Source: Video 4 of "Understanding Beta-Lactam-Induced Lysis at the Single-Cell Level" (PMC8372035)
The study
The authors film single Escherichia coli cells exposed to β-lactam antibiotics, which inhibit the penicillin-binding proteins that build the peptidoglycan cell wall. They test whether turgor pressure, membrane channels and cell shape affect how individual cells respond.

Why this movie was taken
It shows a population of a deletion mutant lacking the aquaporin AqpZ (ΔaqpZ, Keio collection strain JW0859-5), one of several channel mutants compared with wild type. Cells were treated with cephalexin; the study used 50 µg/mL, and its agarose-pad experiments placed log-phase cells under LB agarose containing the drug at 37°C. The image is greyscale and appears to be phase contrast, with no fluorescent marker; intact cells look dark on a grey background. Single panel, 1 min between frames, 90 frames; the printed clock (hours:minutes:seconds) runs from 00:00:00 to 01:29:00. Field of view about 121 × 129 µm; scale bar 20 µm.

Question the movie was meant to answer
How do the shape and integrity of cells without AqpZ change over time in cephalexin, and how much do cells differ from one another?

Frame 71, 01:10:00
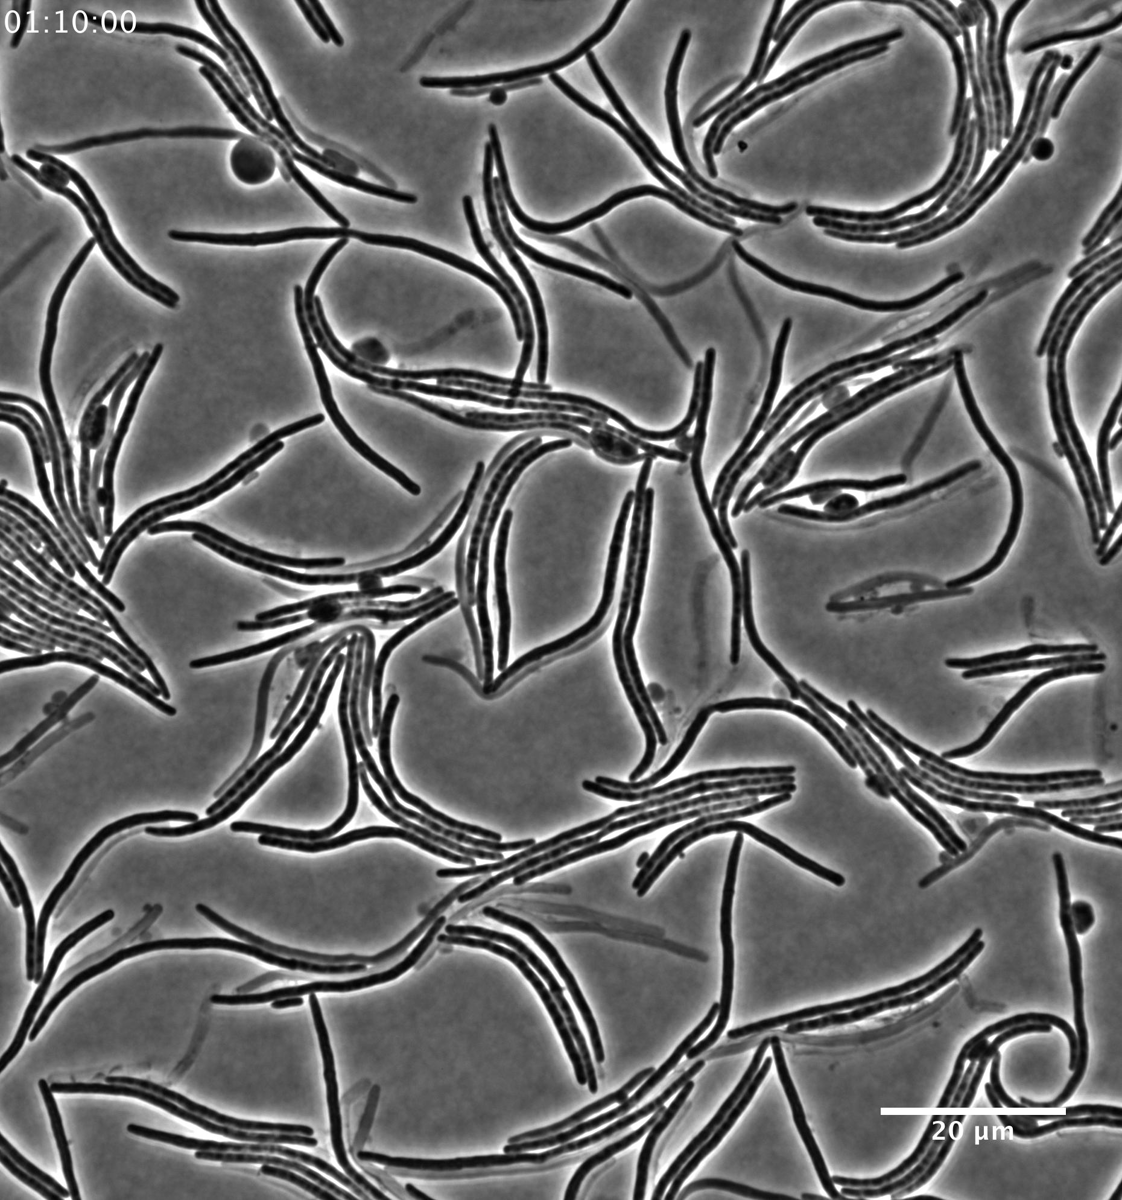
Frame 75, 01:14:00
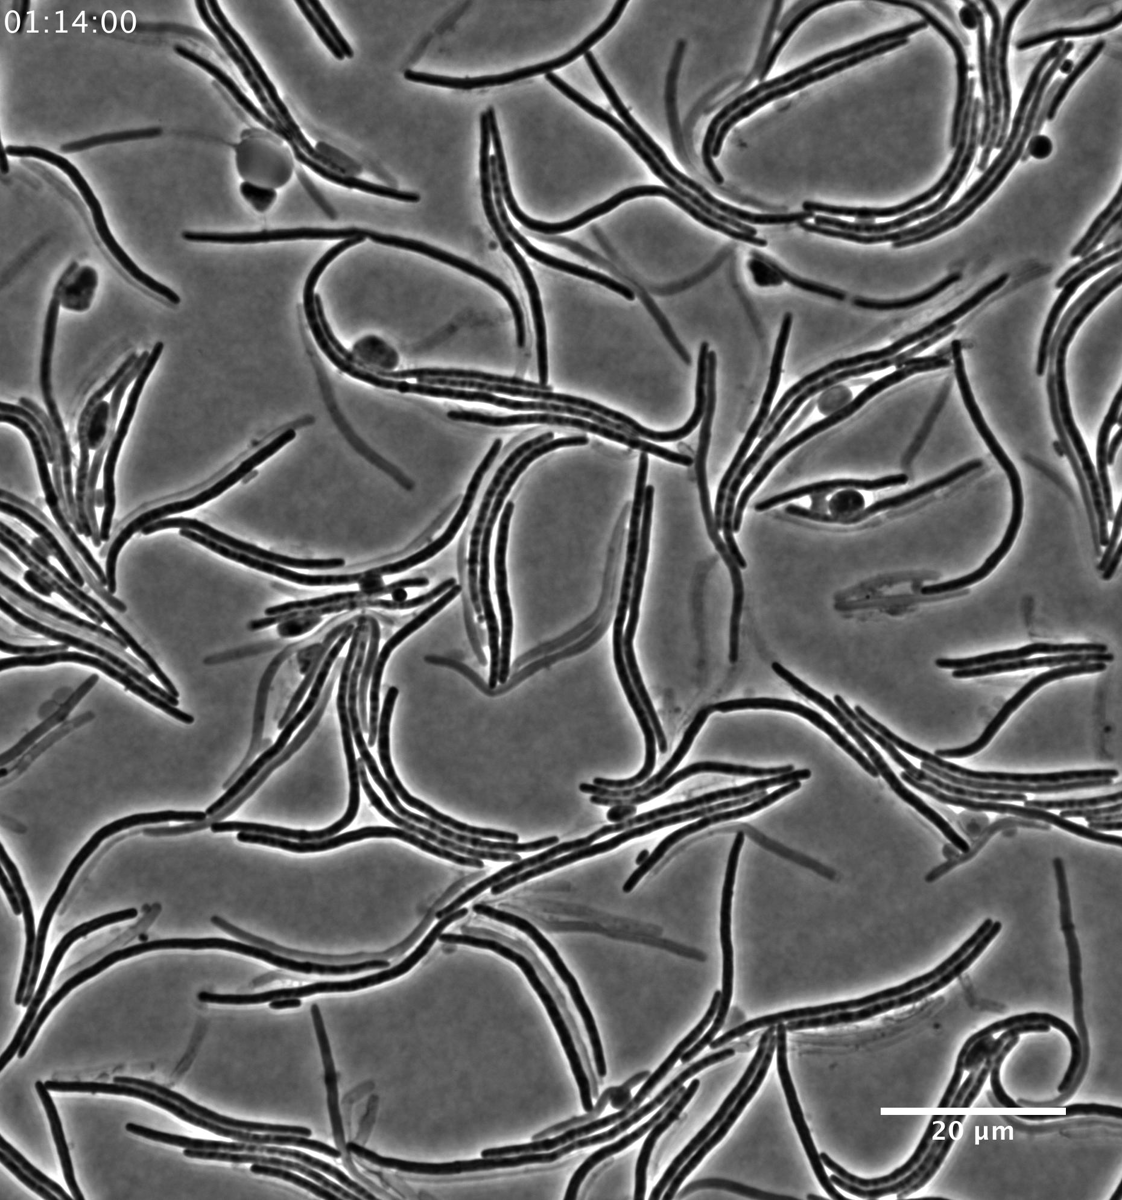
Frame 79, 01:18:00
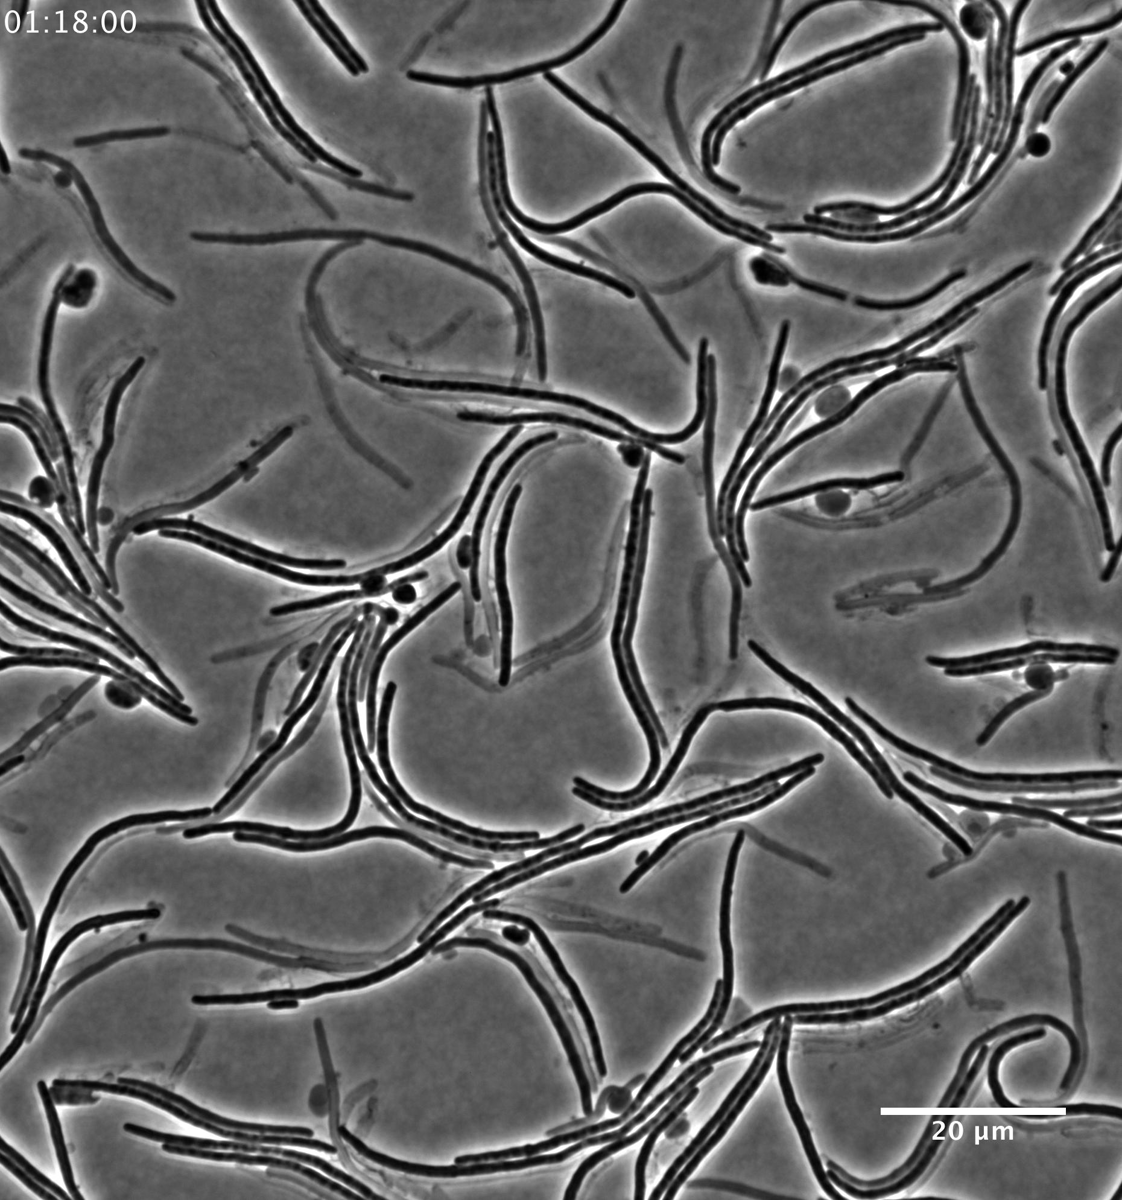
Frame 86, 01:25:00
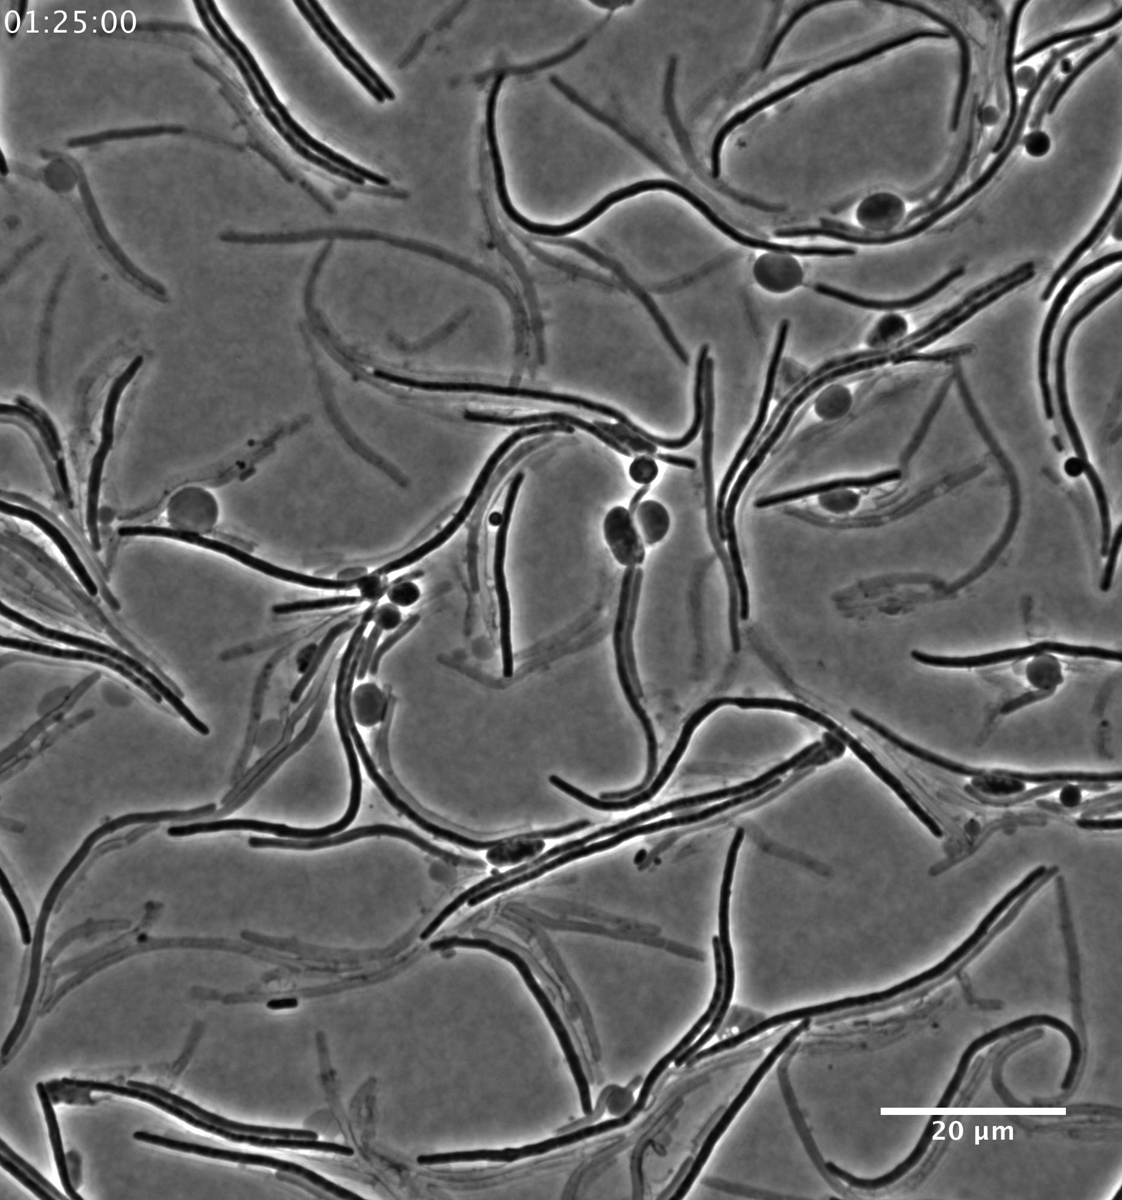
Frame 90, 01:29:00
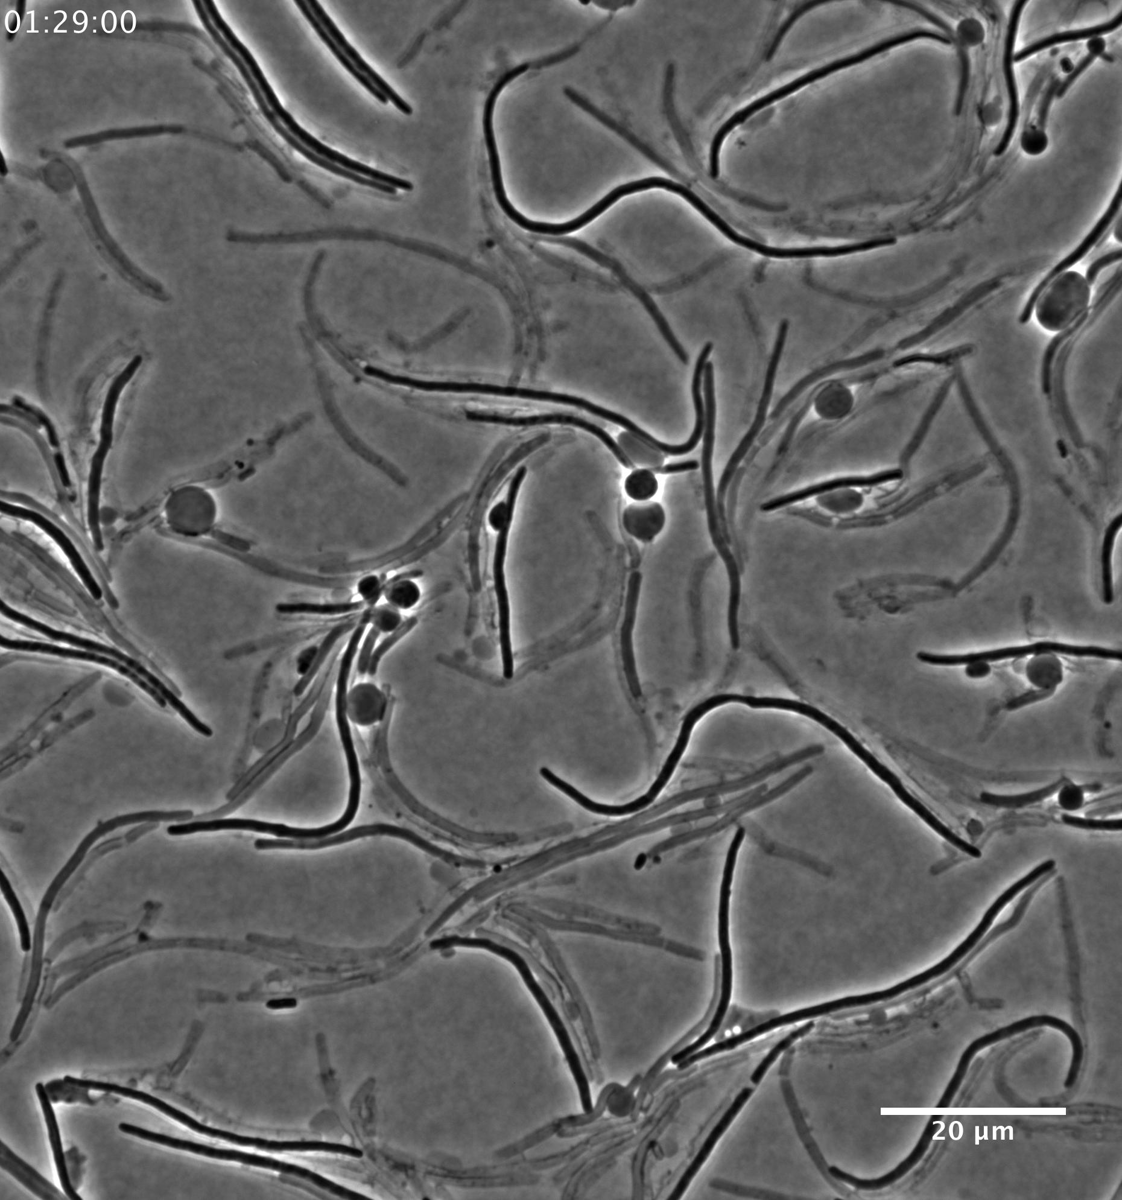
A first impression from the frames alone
A bulging cell's rod seems to shorten toward its own bulge before it empties. Seen: at frame 75 the filament is dense. By frame 77 it has a round dense bulge near the end next to its neighbours. The bulge then stays in place while the free pole appears nearer to it in each sampled frame. The rod left outside the bulge falls from very roughly 12 µm (frame 77) to 9 µm (frame 79) to 6-7 µm (frame 82), and the stub turns grey. No equally long pale sheath is obvious beyond the stub, whereas most emptied filaments here keep their full outline. Inference: either the cytoplasm and membrane retract into the bulge and leave a sheath too faint to see, or the rod slides into or under the bulge through the wall gap, or the wall itself shortens. The usual account, a fixed rod that drains, does not predict a moving pole. The notes do not describe this.

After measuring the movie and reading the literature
One dying cell's contents slide into its bulge
In one antibiotic-treated bacterium, and more rarely in others, the dark cell contents withdraw from the ends of the rod into a growing bulge over several minutes, leaving a pale empty sleeve where the end of the rod had been.

Cephalexin makes E. coli grow into filaments whose wall eventually gives way, and membrane bulges through. The usual picture is a rod of fixed length that carries a bulge and then pales. One filament near the right edge departs from it, and the first reader saw it correctly. No label in this movie tells membrane, wall and cytoplasm apart, so the mechanism is inferred.

Seen: at frame 76 a bulge opens about 5 um from the right pole. The dense part of the long arm falls from about 15 um to 6 um by frame 82, while the bulge grows to a radius of about 1.6 um. The short right arm withdraws too. Drift, repeated frames and overlap do not explain it.

The first reader found no sheath and left three mechanisms open. With contrast stretched, a pale sleeve lies beyond the stub from frame 80 to 90, so withdrawal of the contents from the envelope is the main process. The sleeve's end is not fixed, however: its path to the bulge shortens by about 31%. A wild-type cell in Video_2 shortens by 26% without retraction, though mostly after it lysed, so some sliding of the wall remains possible.

I withdraw a stronger claim. Bulge area looked matched to the rod surface vacated, but that used a width of 0.9 um; the measured width is 1.0-1.1 um, and then the area is about 0.7 of it and drifts. Membrane transfer is possible, not shown.

How common is it? Multi-frame retraction appears in three cells: this one, one of about 14 lasting bulges in Video_5, and one wild-type cell in Video_1 by eye. A further Video_5 bulge in that count, and two found by hand, became spheres between frames. In the main movie, 0 of about 11 other sampled bulges did so clearly, and the single cells in Videos 2 and 3 did not. It is therefore occasional, and not limited to the aqpZ mutant; rates between strains were not compared.

The source paper scores bulge lifetime and radius, including a histogram for this strain, and reports limited volume change in wild type. It does not describe retraction in what I read or viewed. Its model speaks of membrane reorganisation with a fixed rod. The nearest paper I opened describes rod-to-sphere conversion in osmoprotective medium over hours. I rate this a new case of a known kind; two key earlier papers were not opened. An inner-membrane dye with a wall label would decide which layer moves.

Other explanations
1. Wall shortening as the only cause: about 3%. Against: sheath beyond the dense tip; dense loss about 10 um against about 5 um of envelope path. 2. Whole rod, wall included, slides into or under the bulge as main cause: about 6%. For: sheath tip moves about 20 px towards the bulge over f79-88. Against: sheath left behind. 3. Fixed rod that drains: about 2%. Against: a sharp dense/pale boundary travels while the stub stays dark. It does fit other cells, e.g. main #54. 4. Tilt, focus or overlap of two cells: about 1%. Against: one continuous filament f72-75, stable registration, sheath visible in the same plane. 5. A trait specific to the aqpZ mutant: not supported, since it occurs in delta-7 and by eye in one wild-type cell, but frequencies in strains were not compared.

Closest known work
PMC7991099 (opened in part) is the nearest I opened: E. coli turning from walled rods into wall-deficient cells in hypertonic, mostly anaerobic medium over hours, with large periplasm and wall labels. Same: contents separate from the envelope, rod becomes sphere. Differs: osmoprotected, slow; the part I read follows no retracting pole. PMC8372035 (opened): same movie, no retraction described. PMC6763468 (passages): bulging E. coli become L-forms with osmoprotection, lyse without. PMC12081710 (passages): saccharin bulges then ghosts, no retraction in passages read. PMC4401780 (abstract only): Vibrio cholerae spheres under wall inhibitors. Yao 2012 and Wong and Amir 2019 are cited by the source; my searches did not find them and they may contain this. Left as new: a minutes-long, two-arm retraction with a visible sheath on a pad without added osmoprotectant, in 1 measured cell.

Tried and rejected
Against my reading: (1) I had put rod width at 0.9 um, but the measured width at the bulge's own threshold is 1.0-1.1 um. At 1.0 um the bulge area is only 0.67-0.79 of the vacated surface, falling then flat, and volume ratio 1.18-1.52, so neither a strict area balance nor 'water doubles the volume' holds. The earlier claims are withdrawn. Whole-cell volume gain is about 23-57% for widths 1.05-0.9 um (arithmetic), within the spread of Fig. S6A but above its mean. (2) R, R^2, R^3 against length lost all correlate above 0.98, six points. (3) 0 of about 11 other sampled main-movie bulges retract clearly; #54 keeps a full rod and drains; #74 has its pale part next to the bulge and dense part away from it, opposite to the target, unexplained. (4) Video_2 and Video_3 show no retraction. Failed tests: the detector mostly caught parallel rods in the main movie and background in Video_1; dark-pixel counts failed in Video_1 and were confounded by motion in Video_5; tip finder misfired at f83, 85, 90 and bulge finder before f76.

